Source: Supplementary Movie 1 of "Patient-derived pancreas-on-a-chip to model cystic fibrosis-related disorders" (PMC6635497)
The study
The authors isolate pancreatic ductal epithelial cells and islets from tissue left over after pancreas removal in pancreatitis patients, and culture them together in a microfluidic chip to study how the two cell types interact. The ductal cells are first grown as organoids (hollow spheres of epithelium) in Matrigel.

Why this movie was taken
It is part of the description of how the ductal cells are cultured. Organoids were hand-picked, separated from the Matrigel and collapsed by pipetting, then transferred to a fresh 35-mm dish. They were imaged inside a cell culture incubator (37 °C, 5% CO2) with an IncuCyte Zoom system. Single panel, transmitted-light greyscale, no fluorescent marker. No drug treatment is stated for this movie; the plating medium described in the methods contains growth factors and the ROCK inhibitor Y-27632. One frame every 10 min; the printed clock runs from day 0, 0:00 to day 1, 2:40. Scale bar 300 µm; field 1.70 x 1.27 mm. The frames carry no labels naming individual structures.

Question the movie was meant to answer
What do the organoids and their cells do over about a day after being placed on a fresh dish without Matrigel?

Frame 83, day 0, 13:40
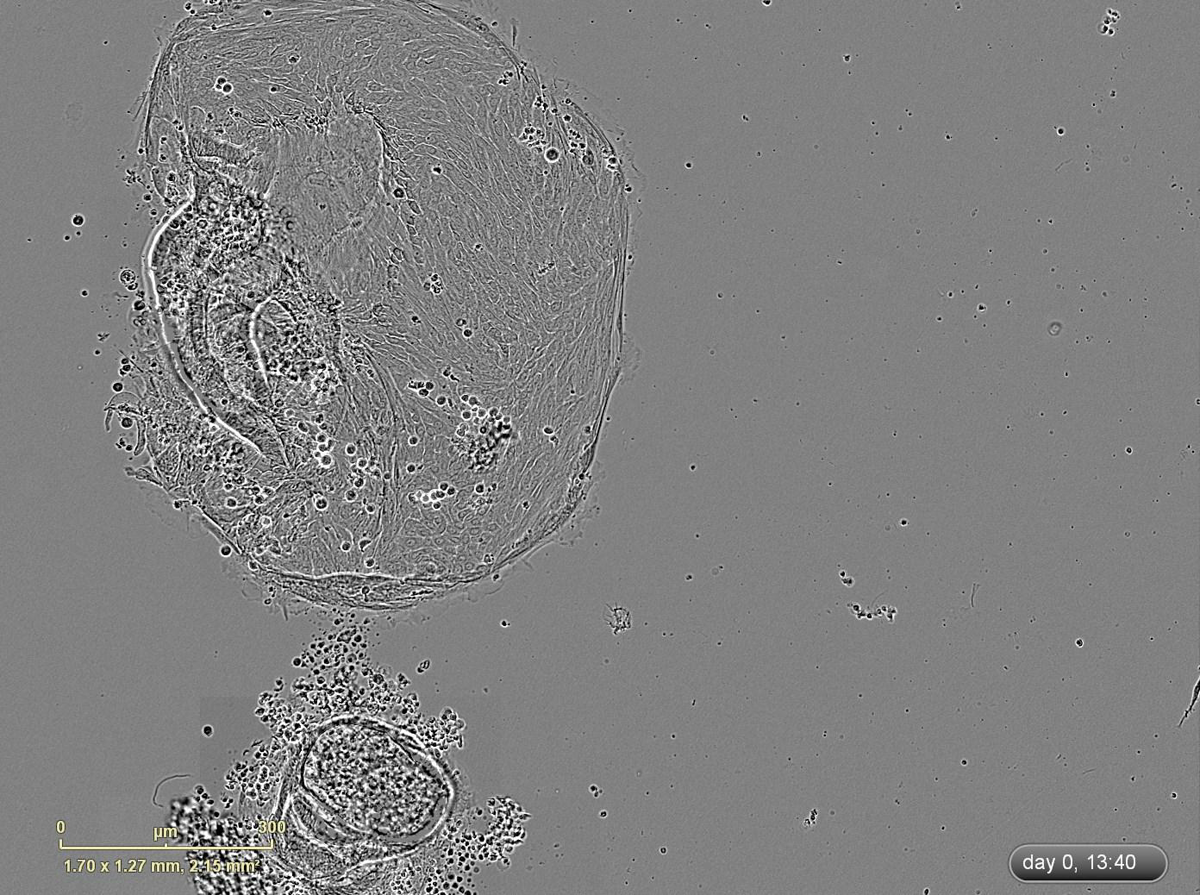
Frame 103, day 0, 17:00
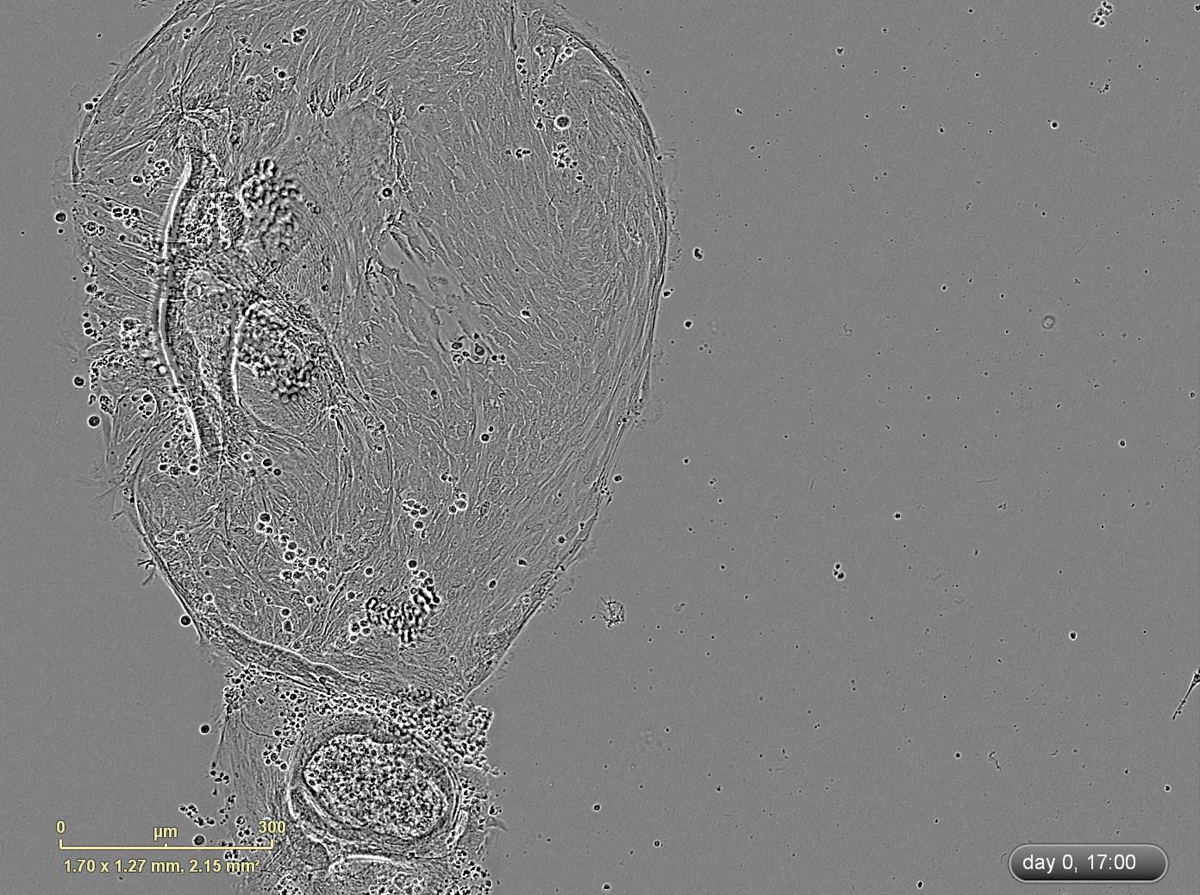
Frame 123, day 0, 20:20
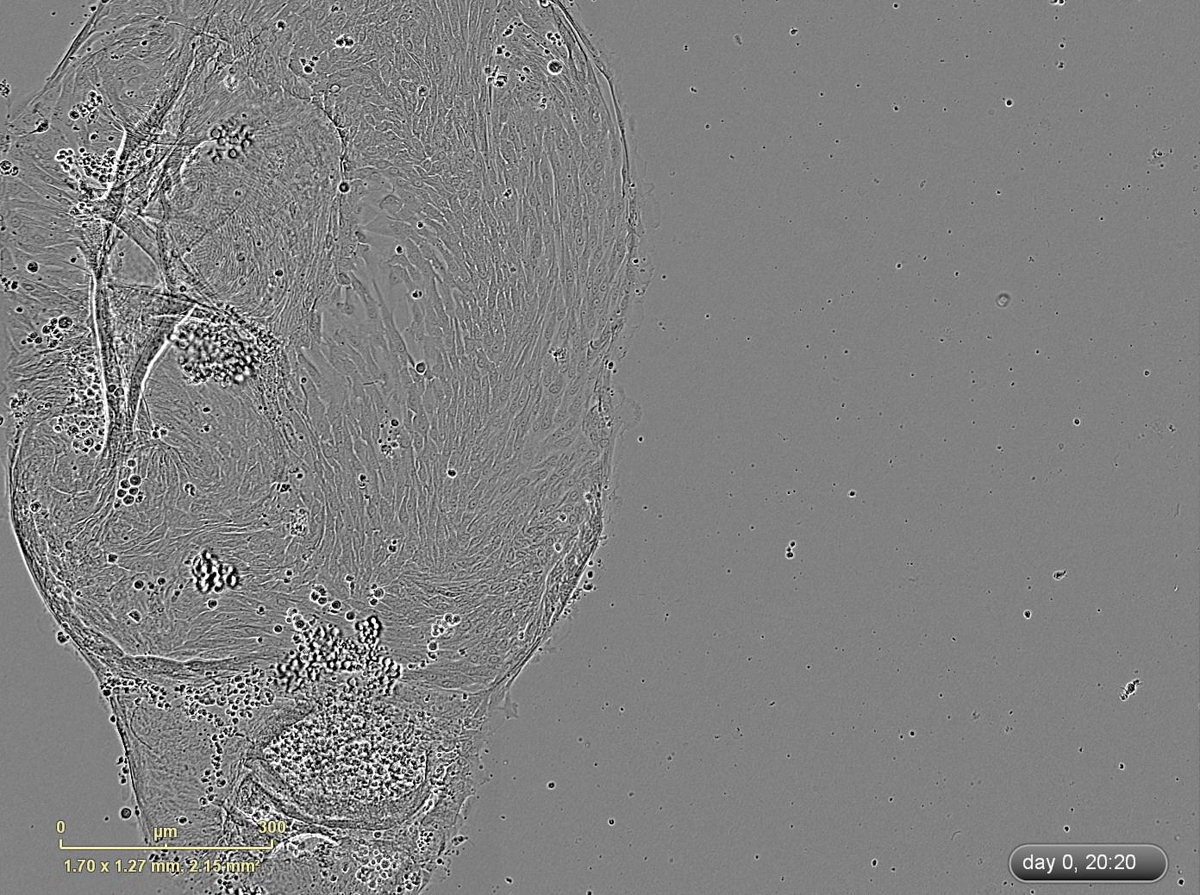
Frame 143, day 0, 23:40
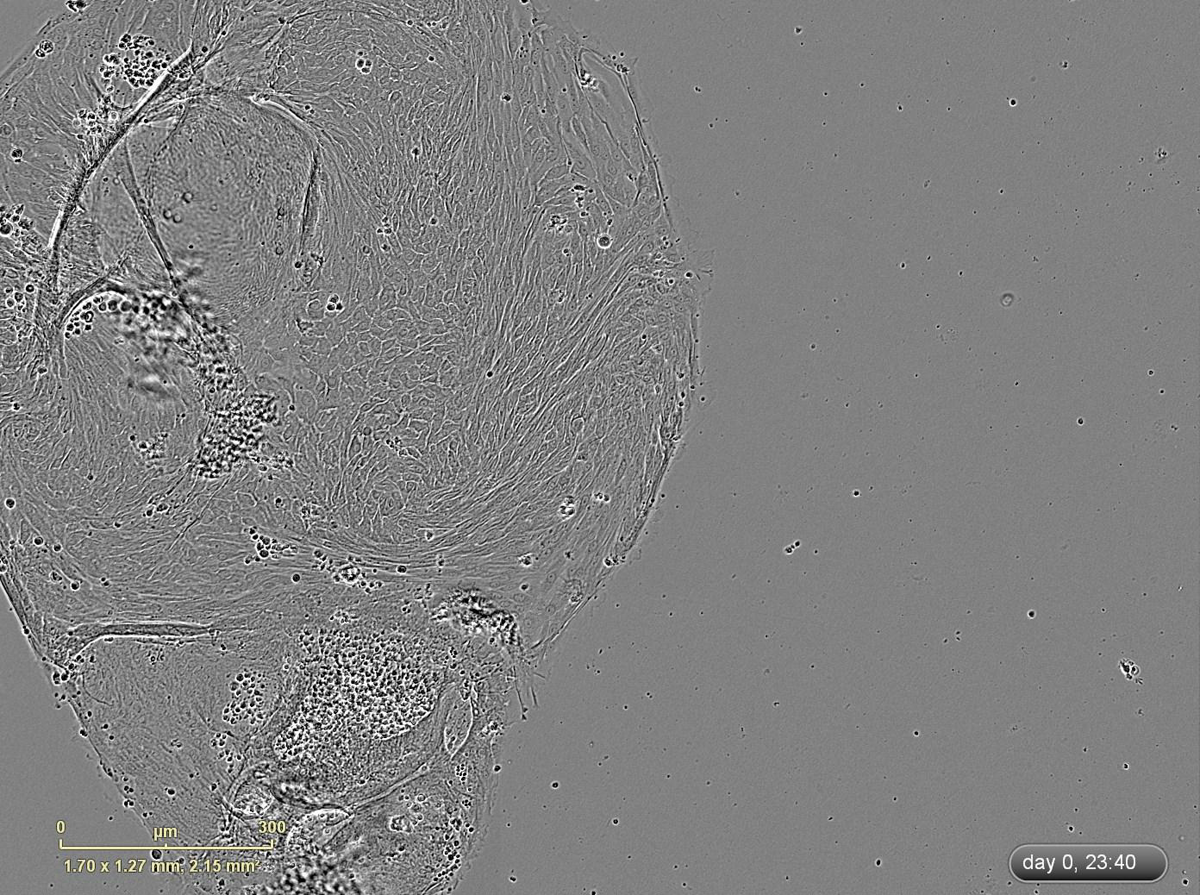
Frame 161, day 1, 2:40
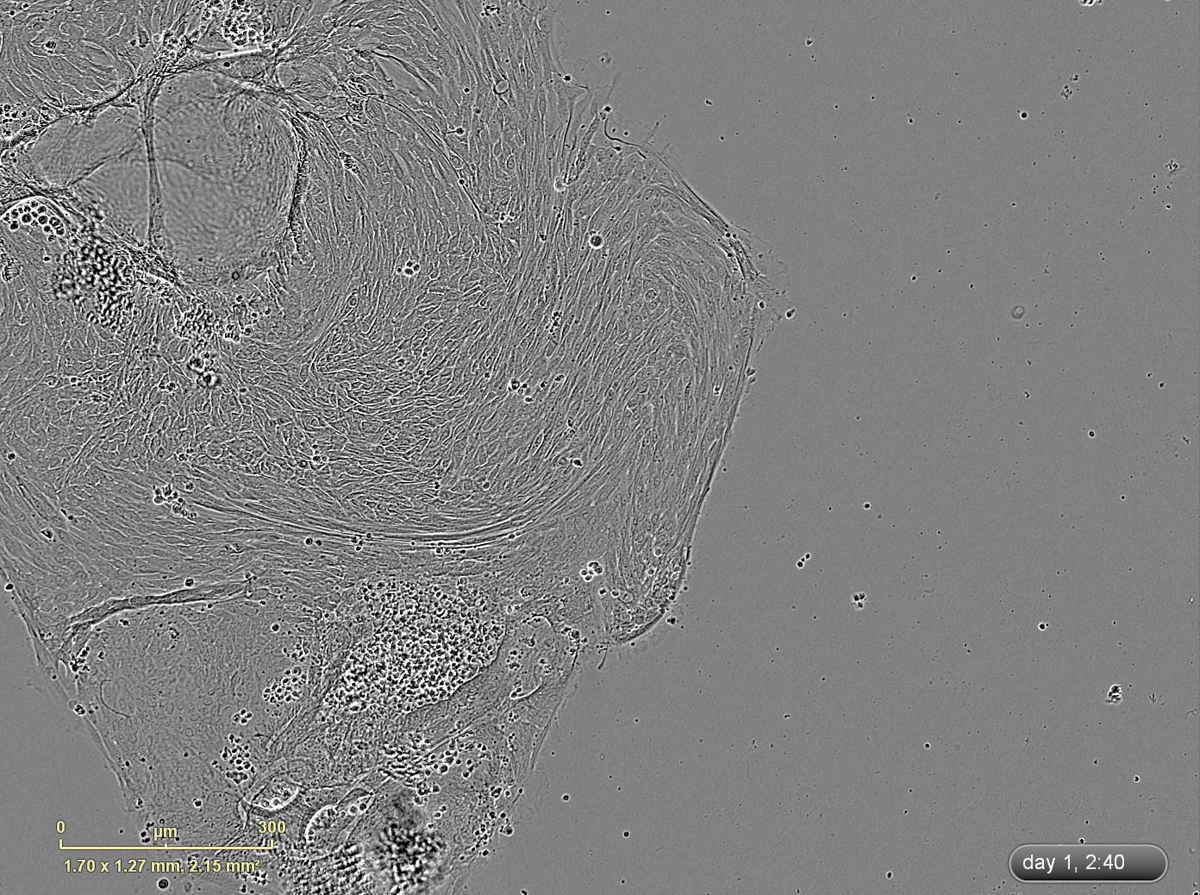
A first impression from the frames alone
A closed compartment seems to form in the flattened epithelium: possible fluid dome, with a thinned fold or a hole as rivals. Seen: one patch becomes ringed by a sharp arc and cords, and its cell texture fades steadily while the sheet around it stays in focus. Known: transporting epithelia on impermeable plastic can trap fluid beneath them and form domes. Inference: ductal ion and fluid transport could have resumed within a day of plating, with cords acting as a fixed rim. This would give a label-free readout of ductal secretion or absorption in a study about CFTR. A stretched, thinning fold, or a hole edged by a contractile band, could look similar in one focal plane.

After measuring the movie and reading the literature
Raised roof of cells within a flattened organoid
In the one movie available, one patch of a flattening human pancreatic duct organoid goes out of focus over about five hours while specks fixed to the dish below it stay sharp, which suggests a raised roof of cells; whether pumped fluid or mechanical pulling lifts it is untested.

What is missing comes first: no z-stack, tracer or transport block exists for this patch, so fluid, seal and CFTR activity are untested. The count is one patch in one organoid in one movie.

Collapsed pancreatic duct organoids settle on plastic and flow out as a sheet. In the last five hours one oval area of the large organoid, about 220 by 305 µm, lies inside a curved rim and cords, and its cell detail fades.

The fading is real and local. Fine texture falls to 0.30 of the neighbouring sheet by frame 160, from parity near frame 135. Mean brightness is flat and no frames repeat. Texture loss alone is weak evidence: a flat, thin, in-focus region earlier scores just as low, and a whole-sheet frequency map flags many other places. The stronger test is the focal plane. Of seven specks in or at the edge of the patch, four are detected in all 18 frames from 144 to 161, three of them within 0.8 px; arbitrary positions pass in 0-6 of 18. The best speck keeps its width from frame 133 to 160 while the blurred cell pattern slides past. So the dish is in focus and the cells over it are not. The late patch also lacks the highest-frequency detail that truly thin cells keep. A hole is unlikely, because coarse texture is about seven times that of bare dish. Blur deepens inward from the right rim. Height remains an inference from one plane.

Two corrections to the first reading. The rim is not new: its right arc is the lip of the thick body, traceable from about frame 60-80. Fading starts near frames 132-138, and the region was already somewhat less detailed than its surroundings earlier. A leftover piece of organoid wall lifting, stretching or re-inflating inside an old fold fits better than a fresh dome in a flat monolayer.

The cause is open. The authors show ZO-1, ENaC and CFTR in these cells and fluid secretion by organoids, so a pumped pocket is plausible. But the surrounding sheet moves clockwise at all 15 measurable sites, about 70 µm/h at the outer radius, around a slower patch, with cords swinging. Pulling could do this without transport.

The paper uses the movie only for monolayer formation; Supplementary Fig. 2 shows lumens beside monolayers in Matrigel. Epithelial domes are long known, the nearest opened paper describing them in settled confluent MDCK. What is left is a possible, unreplicated new setting for a known phenomenon; my limited search found no earlier report of it.

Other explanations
1) Mechanical tenting or suspended residual wall, about 40% (within the raised-roof reading). For: cords swing and tighten; the surrounding sheet moves clockwise at all 15 of 15 measurable sites at 150-190 px radius in f149-161 (9 further sites not measurable), averaging 8.4 px/frame (about 70 µm/h) at 190 px against 1.0 at 50 px inside the patch (interior sites scatter from -1.4 to 4.6). Against: rounded outline. Not excluded.
2) Flat, thinned, in-focus monolayer, about 14%. For: the real thin sheet (f118-124) has a similar mean frequency, 0.147 against 0.136, and similarly low fine texture. Against: the thin sheet shows crisp outlines and its highest-frequency power is 181, 88, 53, 26 against 13, 7, 4, 3 in the late patch, which is below bare dish in most of those bands (33, 15, 6, 3).
3) Hole with bare dish, about 3%. Against: coarse texture about 7x bare, moving; no free inner edge.
4) Debris, focus drift or IncuCyte background-flattening artefact, about 5%. For: clumps blur the patch briefly (f141, f147). Against: trend over about 25 frames; specks and neighbouring sheet sharp.

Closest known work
Nearest opened: PMC10690596: MDCK monolayers form fluid-filled domes at high confluence, about 3 days after seeding, after migration stops; it cites dome work since 1969. Same: rounded raised sheet. Differs: kidney line, settled monolayer, dome and lumen established. What would be new here is only the setting: a day-one, still-moving outgrowth of primary human duct organoid with an inherited fold as rim.
PMC10807165 (opened): pig pancreatic organoid-derived monolayers, CFTR-dependent secretion by electrophysiology after 10-14 days; no dome in the passages returned.
PMC3307781 (opened): human duct culture; no match for dome, hemicyst or fluid.
PMC12897682 (opened): review of CF duct models; no dome assay in the passages returned.
PMC10329037 and PMC9064079, titles and abstract openings only: pressurised curved epithelia; domes in human kidney tubule cultures as a sign of vectorial transport.
PMC6520229 could not be opened.

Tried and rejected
Local fine-texture maps, the coarse/fine ratio (thin-sheet control reaches 0.34 at f125) and mean spatial frequency do not separate thin from raised cells. The whole-sheet high/low-frequency map is not specific either. Specks sharp beneath blurred texture, plus absolute highest-frequency power, are the only measures that help. One candidate speck (188,140) was steady only from f153; three of seven specks are weak. A speck under the in-focus sheet could not be used as a clean control (position SD 2.4 px, like random positions). Motion by phase correlation agreed with block matching for the patch and right sheet.

